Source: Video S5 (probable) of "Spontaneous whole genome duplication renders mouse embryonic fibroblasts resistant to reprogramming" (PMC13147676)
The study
The authors culture primary mouse embryonic fibroblasts (MEFs), follow whole-genome duplication in them, and test how it relates to reprogramming into induced pluripotent stem cells with Sox2, Klf4 and Oct4.

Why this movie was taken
It appears to belong to a set (Videos S4-S8) following individual mononucleated or binucleated MEFs through reprogramming; which type or example this file shows is not stated. The MEFs carry an Oct4-GFP reporter (green, reports activation of the pluripotency gene Oct4) and retroviral H2B-mCherry (red, nuclei), over a transmitted-light image. Retroviral infection takes two days (day -2 to day 0), then reprogramming medium (iCD1) is used to day 7. Imaged on an Incucyte with a 10x objective. Single panel; the printed clock runs from 0d 9h to 9d 3h, about 1 h per frame. Printed scale bar 300 µm.

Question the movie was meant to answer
What happens over time to the tracked cell, its nuclei and any progeny during reprogramming, and does Oct4-GFP appear in them?

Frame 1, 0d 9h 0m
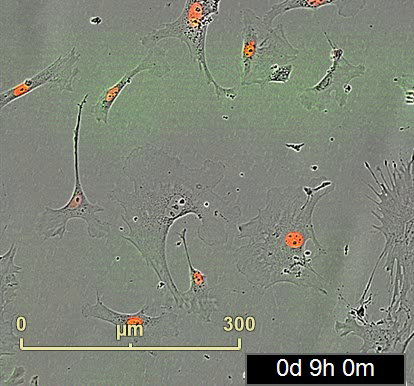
These are primary mouse embryonic fibroblasts: adherent, migratory mesenchymal cells that keep Oct4 silenced. Sox2, Klf4 and Oct4 are supplied to override that identity; if the endogenous pluripotency network engages, Oct4-GFP should switch on, usually after cells become compact and proliferate into colonies. The experiment also follows ploidy: a fibroblast that replicates its DNA but fails to divide can become binucleated or carry one enlarged nucleus, and the question is what such cells and their progeny do. H2B-mCherry marks chromatin, so it can reveal mitosis and nuclear number.

At 9 h the cells are still fibroblasts, sparse and mostly solitary, with spindle shapes, broad lamellae and long trailing processes. H2B-mCherry labels only some of them; classical retroviral vectors need mitosis to reach chromatin, so the unlabelled, very spread cells may not have divided while exposed, or simply escaped infection. Labelled nuclei are in interphase, with dark holes where nucleoli probably exclude histone. The broadly spread cell in the close-up has one round nucleus about 25 µm across, clearly larger than its slender neighbour's, which could reflect higher ploidy or just flattening. No cell shows convincing Oct4-GFP; the diffuse haze extends over cell-free areas, so it is background. The clock's nine-day span suggests this is early infection, before iCD1.

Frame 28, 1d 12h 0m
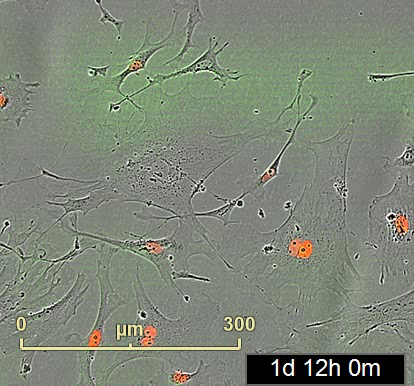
Two routes to binucleation unfold here. One is a probable fusion. A labelled migrating fibroblast meets an unlabelled, spread neighbour at about 23 h, and the neighbour's nucleus, still dark, comes to lie against the bright one by 1d 1h. From 1d 2h it gains faint H2B-mCherry, and by 1d 7h the two sit side by side in what looks like one cytoplasm. Sister nuclei from failed cytokinesis should inherit similar label, so a dark nucleus filling up argues for histone made in a shared cytoplasm; overlapping cells are less likely, since the pair stays together to 1d 12h. The large-nucleus cell noted earlier is a different cell, now to its right and still apparently mononucleated.

The other is mitosis without cell separation. A slender labelled cell with one nucleus rounds up at 18 h with compact chromatin, and at 19 h two equal nuclei lie in a single spindle-shaped cell. They stay in that one cytoplasm as it migrates, so cytokinesis probably failed or its furrow regressed between hourly frames, which is how a fibroblast doubles its genome while keeping two nuclei. All cells remain fibroblastic, and the GFP haze is still background.

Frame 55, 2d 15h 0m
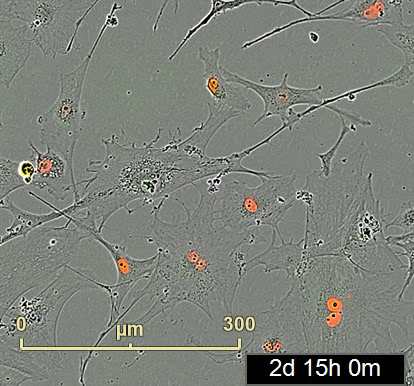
Both binucleated fibroblasts persist through this day without dividing, their nuclei staying in interphase with clear nucleolar holes. In the cell thought to be a fusion product, the nuclei travel and rotate as a pair, and the dimmer one has nearly caught up in H2B-mCherry. That supports a shared cytoplasm supplying histone to both and makes chance overlap less likely. Microtubules and dynein, acting around clustered centrosomes, probably hold them together. A small labelled dot stays beside this pair from about 2d 6h, perhaps a micronucleus, though debris is possible. The second pair stays evenly labelled while its cell flattens and spreads. A third, dimmer fibroblast at the lower edge also shows two clear nuclei by 2d 4h and migrates along the edge into the field; it slips out of view too often to tell how it became binucleated.

The large unlabelled cell pulls in its broad lamella and fills with perinuclear vesicles, probably lysosomes or vacuoles, suggesting stress. A rounded, refractile body bright in both channels is probably dead or dying and autofluorescent, not reprogrammed. The diffuse GFP haze decays gradually through the day, so it comes from the medium or background, and no fibroblast shows convincing Oct4-GFP.

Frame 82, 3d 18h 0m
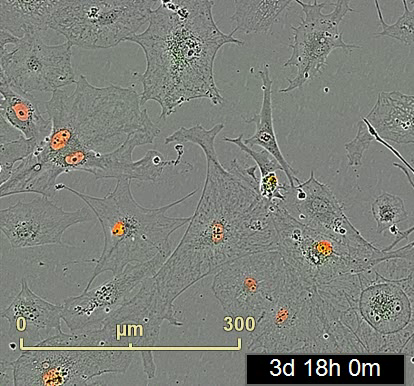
Two binucleated fibroblasts have each divided into two cells with a single nucleus. The dim pair still touches at 3d 6h; an hour later two nuclei sit apart, one without nucleolar holes, joined by a beaded strand like a midbody remnant that lingers while nucleoli return and each cell claims its own territory. The bright, probable fusion pair is pressed together at 3d 9h. At 3d 10h its cell is contracted and refractile around two compact, irregular chromatin masses, as in telophase; the reformed nuclei are about 90 µm apart at 3d 11h and 130 µm at 3d 13h, and by 3d 18h one daughter has left view. Metaphase fell between hourly frames, but each cell probably pooled both nuclei's chromosomes on one spindle. Tetraploid MEFs studied elsewhere mostly divide in this two-way fashion by clustering their extra centrosomes (PMC3208627). H2B-mCherry specks lie between the bright daughters, then around the departing nucleus, probably lagging chromosomes that become micronuclei.

The other evenly labelled pair stays binucleated, with weaker mCherry. Another cell with two large, bright nuclei enters from the left edge by 3d 14h. A mononucleated neighbour probably dies around 3d 5h, leaving a shrunken autofluorescent body. The vesicle-filled cell migrates and respreads, so my stress reading was too strong. Perinuclear fluorescence near vesicles is not convincing Oct4-GFP.

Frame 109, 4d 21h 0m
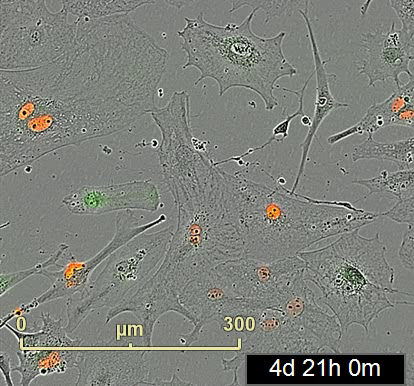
The two mononucleated daughters of the dim binucleated cell divide almost together, and one unlabelled cell may be starting to express the Oct4 reporter. At 4d 8h one daughter's chromatin is condensed and knobbly inside a drawn-in cell, while the other's nucleus is still intact. At 4d 9h both have split: four small, compact nuclei are present, the right-hand pair still surrounded by refractile blebs. By 4d 12h all four have nucleoli again and remain spaced apart. The two mothers were born together about 26 h earlier, so near-simultaneous division fits sister cells sharing cycle timing, and it shows that the earlier binucleated state did not stop this lineage cycling.

The unlabelled, migrating cell gains GFP signal from about 4d 7h. By 4d 21h the signal includes its nuclear region and leading lamella, a better match for soluble GFP than for vesicle autofluorescence. It remains spread and solitary, so this may be early or partial Oct4 activation, not established pluripotency.

The brightly labelled cell with two large nuclei spreads enormously without visibly dividing. Another bright cell's chromatin becomes lobed, with separate fragments, perhaps micronuclei or damage.

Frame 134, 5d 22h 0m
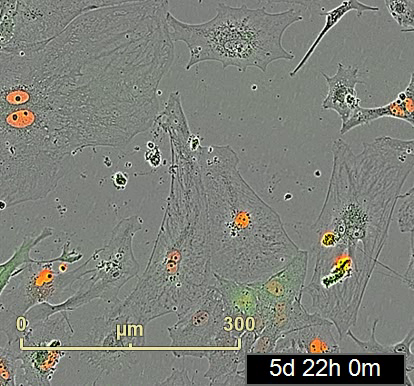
The dim cell's progeny keep cycling, and one mitosis goes wrong shortly before Oct4-GFP appears. At 5d 3h two of the four cells are dividing: one separates two plates, while its sister splits its chromatin into three masses with furrows between them. By 5d 9h two of those masses are paired nuclei in one cell and the third is alone, so a probably tripolar spindle with partial furrow failure made one binucleated and one mononucleated daughter. Extra centrosomes inherited from the binucleated ancestor would explain this; 12% of tetraploid MEFs formed multipolar spindles in other work (PMC3208627). Another relative shows a metaphase plate at 5d 13h and two daughters at 5d 14h, bringing the family to eight nuclei.

Faint GFP first fills the mononucleated product of the three-way split, from about 5d 9h, then a spread relative above it, and is weak in the binucleated sister. By 5d 22h it outlines their cytoplasm, but the cells are still flat.

The unlabelled GFP cell is spread at 5d 9h, collapses by 5d 14h into a bright ball with beaded processes, then shrinks and loses its GFP, probably as its membrane leaked, so reporter activation did not secure its survival. Another elongated GFP-positive cell persists.

The giant and central binucleated cells do not divide and stay GFP-negative. A large unlabelled cell contracts and then respreads. Bodies bright in both channels are probably autofluorescent remains.

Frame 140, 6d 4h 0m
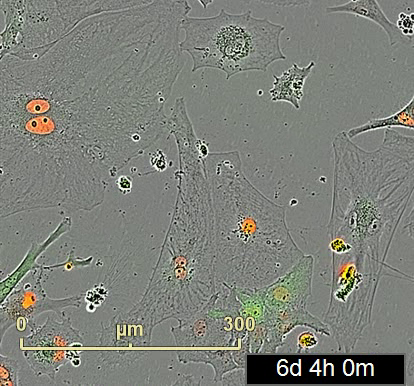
The progeny of the dim binucleated cell are strengthening their Oct4 reporter while other cells around them die. GFP brightens in two adjoining members, filling the upper cell's spread cytoplasm and concentrating around the nucleus of the mononucleated cell born in the three-way division. Its binucleated sister stays faint and other relatives almost dark, so activation is uneven even between cells of one mitosis. No new division is evident, so the gain probably reflects continued transcription and accumulation of stable GFP. The cells are still flat, with no compact colony.

A brightly labelled cell beside them rounds up by 6d 1h, then shrinks into a dense body bright in both channels instead of forming daughters, which argues for death over mitosis. An unlabelled, vesicle-filled cell collapses into blebs between 6d 3h and 6d 4h, probably by apoptosis. Reprogramming-factor stress could contribute, but this movie cannot show the cause.

The giant binucleated cell advances its lamella and carries both interphase nuclei along together. It and the central binucleated cell remain undivided and without convincing Oct4-GFP, so they are alive but not visibly reprogramming.

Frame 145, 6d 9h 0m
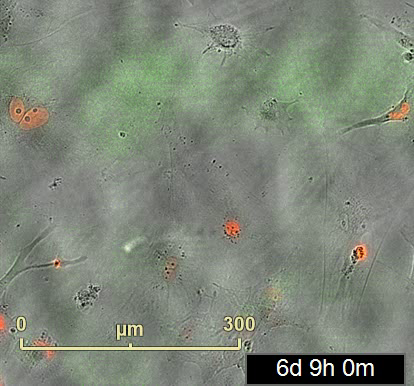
The culture is mostly holding its fates, and the apparent loss of Oct4-GFP at 6d 9h is not evidence of silencing. Through 6d 8h the two adjoining reporter-positive cells stay bright and flat without dividing. An hour later green haze covers even cell-free areas and contrast is poor throughout, so reporter level cannot be judged, though their dim H2B-mCherry nuclei remain.

The giant cell's two nuclei rotate together from stacked to angled, with nucleoli intact, so they remain coupled in interphase. The central binucleated cell also keeps its pair.

A body bright in both channels, with a large blister, appears at the edge at 6d 8h and is gone by 6d 9h, along with several other remains. Dead cells adhere weakly, so a medium change probably washed them away and could also explain the haze. The vesicle-filled polygonal cell seems to pull in its lamella abruptly, leaving thin retraction fibres; handling or cooling may have triggered this, but the poor contrast exaggerates it.

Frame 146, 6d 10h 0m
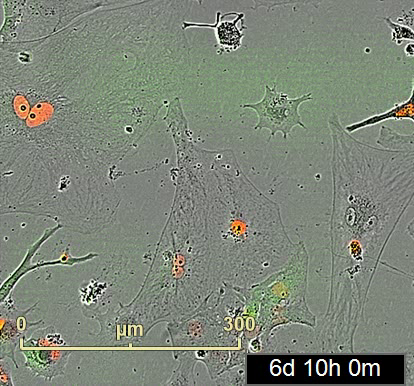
The dim cell's progeny have kept their Oct4-GFP, confirming that the apparent loss at 6d 9h was optical rather than silencing. Reporter again fills the cytoplasm of adjoining flat cells with weak H2B-mCherry nuclei, while a nearby relative stays almost dark. They have not compacted or visibly divided, so activation remains uneven and does not show established pluripotency.

The giant cell keeps its two coupled interphase nuclei within an enormous fibre-streaked lamella, probably stress fibres. The haze over it continues into cell-free areas, so it is not convincing reporter. The central pair also persists in a broad, anchored cytoplasm. On the right, a spread unlabelled cell shows two oval nuclear outlines, so it may be binucleated too; the bright clump beside them is probably dead-cell material.

The upper vesicle-filled cell is dense and refractile with stiff processes, so its retraction was real. Its star-shaped neighbour still spreads between pointed adhesions, its concave edges suggesting contractile tension.

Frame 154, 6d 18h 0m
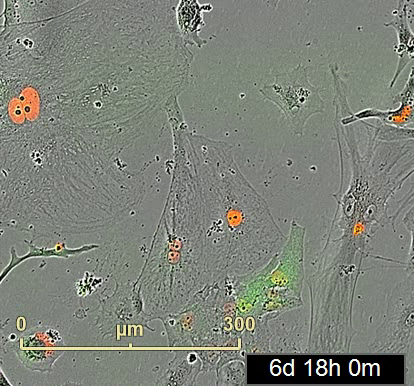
Oct4-GFP is spreading among the dim cell's progeny without visible division. The upper flat cell stays bright, the binucleated sister is gaining signal around both of its nuclei, and a left-hand relative rises just above background, while the mononucleated cell that lit up first has stopped brightening. The haze fades elsewhere meanwhile, so these gains are probably real accumulation. The cells stay spread, so reporter activation still runs ahead of any compaction.

The giant cell's nuclei close from a V to lie flank to flank by 6d 13h, then stay together with nucleoli intact. The haze over it fades with the background, confirming it was not reporter. The small central pair also stays in interphase. A boundary now separates it from a cell with one bright nucleus, so the broad cytoplasm I assigned to the pair probably included this neighbour.

The upper retracted cell was not dying: from 6d 15h it elongates, regrows processes and migrates to the giant cell's edge. Its star-shaped neighbour respreads a thin lamella. The unlabelled cell's two nuclear outlines stay together as it narrows, strengthening the binucleate reading.

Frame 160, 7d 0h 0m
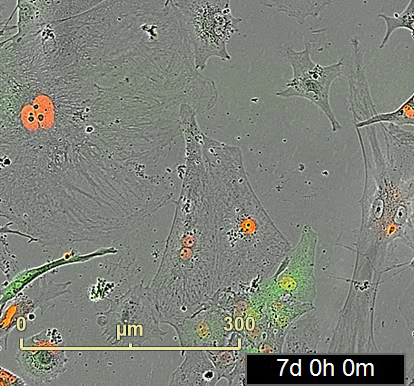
The dim cell's progeny are extending Oct4-GFP to more of their members while staying flat. Reporter fills the cytoplasm around the uppermost nucleus evenly and has brightened further, and a left-hand relative that was nearly dark now carries GFP around its H2B-mCherry nucleus, so activation is staggered. The cell that lit up first does not share in the gain. No mitosis or compaction is visible. The elongated cell near the giant cell thickens as its body moves into view and is plainly brighter in the GFP channel, which makes genuine reporter more likely, though thickness and autofluorescence could add signal.

The giant cell's nuclei stay flank to flank in interphase while its fibre bundles coarsen, probably tensioned stress fibres, and its upper lamella advances. The central pair shifts together along its cytoplasm. Neither shows convincing reporter.

The unlabelled cell carries its two nuclei and bright clump along together. Scattered mCherry specks now surround the nuclei, perhaps engulfed dead-cell material in lysosomes. The retracted cell flattens again, and its star-shaped neighbour migrates away, leaving a tapered tail.

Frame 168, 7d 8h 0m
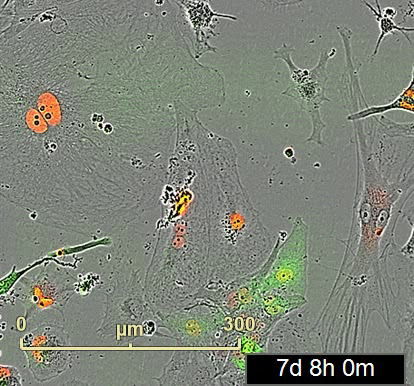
The small H2B-mCherry lineage keeps its Oct4-GFP without visible mitosis, but its members are diverging. Reporter strengthens in the spread upper cell, in the binucleated cell below it and in the left-hand relative, while the mononucleated cell that lit up first grows slightly weaker. A compact, very bright patch emerges at the group's lower edge from 7d 1h. It could be a cell starting to compact, but a rounded or dying cell is equally possible.

Between 7d 7h and 7d 8h the upper vesicle-filled cell and the cell at the upper right suddenly become dense bodies with stiff processes. The same upper cell did this about 23 h earlier and recovered, and fresh debris and mild haze again accompany it, so a daily medium change probably triggered actomyosin contraction. The double-bright clump beside the central pair arrived in the same hour and is probably dead material, not reporter.

The giant cell's nuclei open slightly into a V, and the central pair stays interphase. In the unlabelled binucleate cell, the nuclei draw closer while the mCherry clump shrinks and perinuclear specks spread, supporting lysosomal breakdown of engulfed remains.

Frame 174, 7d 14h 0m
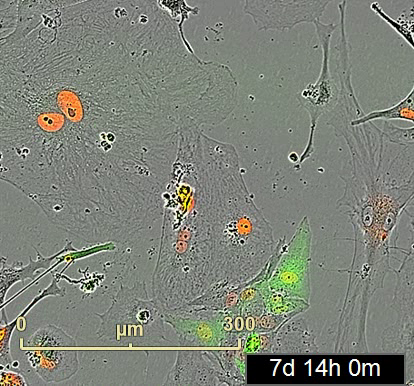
Oct4-GFP activation is reversing in one relative while others strengthen. The mononucleated cell that lit up first, born in the three-way division, has faded until its H2B-mCherry outshines its GFP, although the flat upper cell, the binucleated sister and the left-hand relative keep gaining. Because they share the same field, focus or haze cannot explain it; falling Oct4 promoter activity with GFP turnover is more likely. No mitosis is visible. The compact bright patch at the group's edge persists in GFP without matching mCherry, unlike the double-bright remains. That makes a living, rounded reporter cell somewhat more likely than debris, but it has not grown into a colony.

In the giant cell, the two nuclei swing until they touch only at their ends, and shift with the lamella as it advances. Two nucleolar holes in the upper nucleus draw together into one by 7d 14h, probably nucleolar coalescence, though rotation could overlap them. The central pair stays in interphase.

Motility quickens between 7d 12h and 7d 13h: the lobed-chromatin cell elongates and migrates off, trailing a tail, so it is viable. The star-shaped cell becomes bipolar. The elongated GFP-positive cell's thick body withdraws, leaving a GFP-filled rod tethered by taut threads, perhaps a stranded tail. Both contracted cells extend processes but remain dense.

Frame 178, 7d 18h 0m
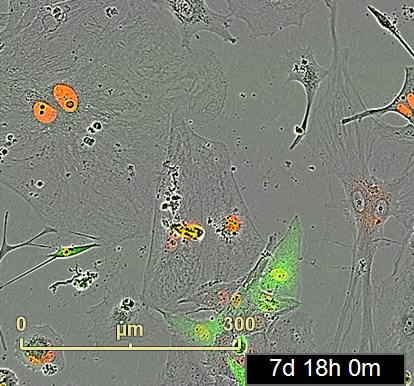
The small lineage keeps its split pattern without visible mitosis: the upper, left-hand and binucleated members stay flat and Oct4-GFP-bright, the relative that lit up first is now mostly H2B-mCherry, and its immediate neighbour never gained reporter. This is maintenance in some cells and loss in one, not colony growth. The compact bright body at their edge rounds up more tightly by 7d 17h; part of it is hidden at 7d 18h, so its state cannot be judged.

The GFP-filled rod I called a stranded tail shortens into a tapered spindle, its compact labelled spot now within it. A small living cell is now plausible, though a cytoplasmic fragment carrying debris is not excluded.

The giant cell's nuclei swing from end-to-end toward side-by-side with nucleoli intact, still interphase. The upper contracted cell respreads from 7d 15h, again showing reversible contraction, while the one at the upper right stays dense. The bipolar cell withdraws its upper process and fans out a lamella there, probably repolarizing. Beside the central pair, the double-bright clump slides across the cell without losing signal in either channel, as remains dragged by the cell would.

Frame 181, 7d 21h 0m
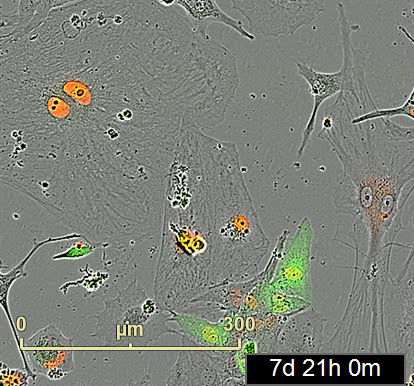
The GFP-filled spindle looks less like a stranded tail and more like a small detached body. Its long tether disappears by 7d 19h, and it shortens into a leaf shape while the labelled spot shifts to its margin. With its GFP retained it is still membrane-bound, but a cytoplasmic fragment remains as likely as a tiny cell. A neighbouring unlabelled fibroblast extends a process toward it as its body migrates into view.

The upper, left-hand and binucleated members of the small lineage stay flat and Oct4-GFP-positive without visible mitosis. The compact patch at their edge persists as a bright, rounded body.

In the giant cell the two interphase nuclei tilt together until nearly parallel, and the upper one's large nucleolus shifts from its end toward its centre, perhaps because the nucleus rolled. The double-bright clump pivots onto the central pair's nuclei, hiding them. The formerly bipolar cell moves toward the unlabelled binucleate cell and sheds a round body from its tail by 7d 21h, probably adherent remains.

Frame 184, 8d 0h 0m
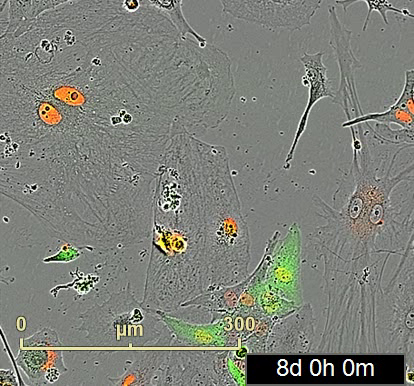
The small lineage maintains Oct4-GFP in its upper, left-hand and binucleated members without visible mitosis or colony growth, but the compact body at its edge now looks less like a living reporter cell. By 7d 23h a dense round body with little GFP sits against a separate, elongated GFP-positive cell below it. I probably merged the two earlier; the round body may be remains, or a cell that lost its GFP. The binucleated reporter cell looks grainier around its two nuclei, perhaps slight contraction.

The fibroblast reaching toward the GFP-filled spindle withdraws its process by 7d 22h, so contact led to no engulfment, and the spindle keeps its GFP.

In the giant cell the upper interphase nucleus swings more crosswise, reopening the V, while separate debris clusters above the lamella gather together, perhaps carried by cortical actin flow. The unlabelled binucleate cell's broad upper extension narrows to a stalk, dragging the round remains along its edge. At the right margin a labelled cell shows two nuclear profiles, either two nuclei or lobed chromatin.

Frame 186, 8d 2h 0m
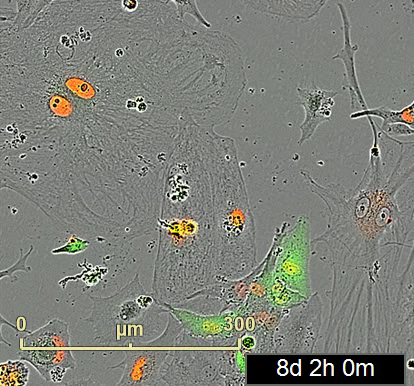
The fastest change is in the unlabelled solitary cell between the giant and binucleate cells, which hauls its body along its own long process. The far tip stays anchored for the first hour while the body travels roughly 50 µm toward it over two hours, then the tip shortens and the cell becomes compact and spread. Myosin contraction pulling against a firm adhesion would explain this, so the apparent tail was serving as a leading process.

The unlabelled binucleate cell's upper extension keeps narrowing into a strand with small side spikes, and its attached remains are drawn toward the body, as in continued retraction. A thin separate cell lying there is also possible.

The small lineage stays flat, without visible mitosis. Its grainy reporter cell again shows the paired nuclei it has carried since the three-way division, so a binucleated cell can switch on and hold Oct4-GFP. The round body below carries patchy GFP, so it may be a dying reporter cell.

The giant cell's nuclei tilt slightly, still in interphase. The clump over the central pair shifts, exposing some H2B-mCherry.

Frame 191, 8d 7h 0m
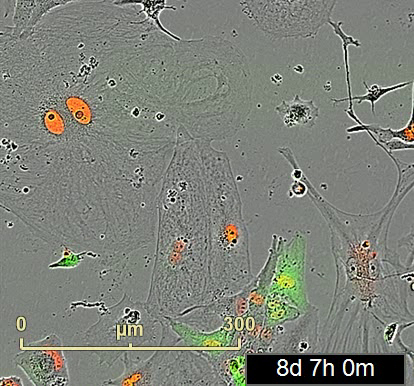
The central binucleated cell is still alive in interphase: two intact, dim H2B-mCherry nuclei reappear side by side when the clump covering them detaches between 8d 6h and 8d 7h. The clump was therefore external remains, and its brightness was never reporter. Other debris thins in the same hour and mild haze returns, about 23 h after the last such wash, so another medium change is likely. The cell at the top edge is again dense and spiked, consistent with its repeated contraction.

The GFP-filled spindle keeps its signal and stays put through this wash, so it is firmly adherent, though possibly still a fragment.

In the giant cell, the upper nucleus gradually swings upright until the pair lies nearly parallel, still coupled and in interphase. The unlabelled binucleate cell pulls its body back while a long upper-left process lengthens, and the solitary cell draws into a small, spiky disc. In the small lineage the upper, left-hand and binucleated cells stay flat and Oct4-GFP-positive, while the relative that lit up first keeps a bright H2B-mCherry nucleus with little GFP. No mitosis is visible.

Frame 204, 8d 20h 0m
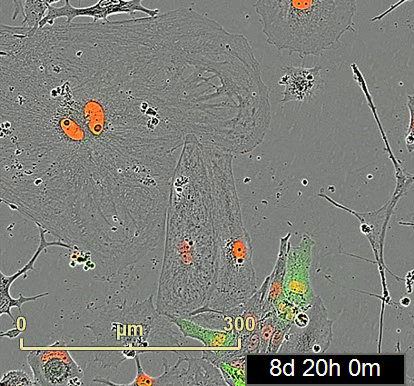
The GFP-filled spindle has broken apart, so its retained GFP did not mark lasting survival. It is intact at 8d 9h, but by 8d 11h it is a cluster of beads with only patchy GFP, as in membrane rupture or apoptotic fragmentation, whether it was a tiny cell or a fragment. A neighbouring unlabelled cell's process reaches the remains only afterwards; no engulfment is evident.

The unlabelled binucleate cell migrates away from its long processes: its body and nuclei move down and leave view by about 8d 16h, while the trailing arms thin into taut strands.

The small lineage is losing Oct4-GFP overall, without clear mitosis. The relative that lit up first is nearly reporter-free, and the upper and left-hand cells dim by about a quarter while their H2B-mCherry holds steady. Waning promoter activity would do this, though the background also falls, so a change in the green channel could contribute. The binucleated cell contracts but keeps both nuclei; the refractile body beside it arrived from outside at 8d 9h to 8d 11h and is probably a dead cell.

In the giant cell, the upper nucleus's nucleolus shifts to its lower end and its inner margin becomes notched, possibly indented by cytoskeleton or vesicles. Both nuclei remain in interphase. The contracted cell along its upper edge respreads again.

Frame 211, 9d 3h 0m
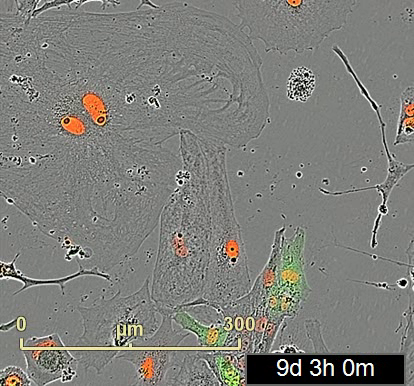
The movie ends with Oct4-GFP still present in the small H2B-mCherry lineage but weakening, without a compact colony or visible mitosis. The flat upper cell, the left-hand cell and the binucleated cell remain positive, yet all have dimmed further while H2B-mCherry stays strong, so activation looks incomplete or unstable rather than locked in; a drop in green-channel sensitivity could add to this. Once the refractile body moves off, two intact nuclei are clear in the binucleated reporter cell. The relative that lit up first now shows almost only H2B-mCherry. The unlabelled neighbour beside them withdraws its lamella by 9d 3h.

In the giant cell, the upper nucleus's notch becomes an internal slit around 8d 22h and largely smooths out by 9d 1h, probably a reversible fold of the nuclear envelope. Its paired nuclei stay in interphase. The central binucleated cell keeps its nuclei while its upper left edge retracts beside the giant cell. Neither shows convincing reporter.

The broken spindle loses its remaining GFP and forms a clear blister by 9d 1h, consistent with membrane leakage. The spiky solitary cell becomes a granular ball by 9d 3h, perhaps dying, though contraction remains possible. On the right, the stretched arm releases its lower tip and recoils.

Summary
Sox2, Klf4 and Oct4 push fibroblasts toward pluripotency, while some of these fibroblasts double their genomes by becoming binucleated. One does so by apparent fusion: an unlabelled nucleus joins a labelled one by 1d 1h and fills with H2B-mCherry. Another rounds for mitosis at 18 h and re-spreads at 19 h with two nuclei in one cell. A third, dim one migrates in from the lower edge. The fusion product and the dim cell each divide into two mononucleated daughters, at 3d 9h to 3d 10h and 3d 6h to 3d 7h. The dim cell's daughters divide again at 4d 8h to 4d 9h. At 5d 3h one granddaughter splits its chromatin three ways, leaving one mononucleated and one binucleated cell; a sister divides normally, and another cell divides at 5d 13h, giving eight nuclei. Oct4-GFP appears in this family from about 5d 9h and spreads, but the first cell to light up loses it by 8d 20h and the rest dim toward 9d 3h. The cells stay flat. An unlabelled GFP-positive cell dies between 5d 9h and 5d 22h. The giant and central binucleated cells stay in interphase and GFP-negative. Abrupt, mostly reversible contractions probably followed daily medium changes.

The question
The movie largely answers it, although the tracked cell is not marked. The likeliest candidate is the dim binucleated fibroblast. It divides into mononucleated cells by 3d 7h, these keep cycling, and Oct4-GFP appears in several descendants, including one that became binucleated again. The signal is faint at 5d 9h, clear by 7d 0h, weaker at 9d 3h, and absent from some relatives. No compact colony forms, so this is reporter activation, not established iPSCs. The two binucleated cells that never divide also never show convincing reporter. That fits a need for proliferation, but these few cells cannot separate the effects of ploidy, division and factor dose. How the dim cell became binucleated is not clear, because it slips out of view.

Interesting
1. Binucleated cells resolving by mitosis, then a three-way split. Pooling two nuclei on one spindle would give tetraploid mononucleated daughters with extra centrosomes; tetraploid MEFs usually cluster these, but 12% formed multipolar spindles in other work (PMC3208627). The tripolar mitosis at 5d 3h and the chromatin specks after the 3d 10h division are what imperfect clustering would produce. Confidence is high for the divisions, moderate for the three-way spindle, low for the cause. Centrosome and tubulin reporters imaged every few minutes, with DNA content of the progeny, would test it.

2. Staggered and reversible activation among relatives. The mononucleated product of the three-way split lights up first, is bright at 6d 4h, and fades from about 7d 8h while its upper and left-hand relatives are still gaining. Chromosome missegregation, unequal factor dose or stochastic chromatin opening could explain it. Confidence is high for the timing and shared ancestry, low for the cause. Factor-level reporters, karyotyping and endogenous Oct4 and Nanog staining would help.

3. Two fates for binucleated cells. Some re-enter mitosis within days, whereas the giant and central cells keep paired interphase nuclei to the end, the giant one spreading while its nuclei rotate together. Senescence or a p53-dependent arrest is possible. Confidence is high for the behaviour, low for the cause. EdU, p21 and senescence staining would test arrest; dynein or actomyosin inhibition would test rotation.

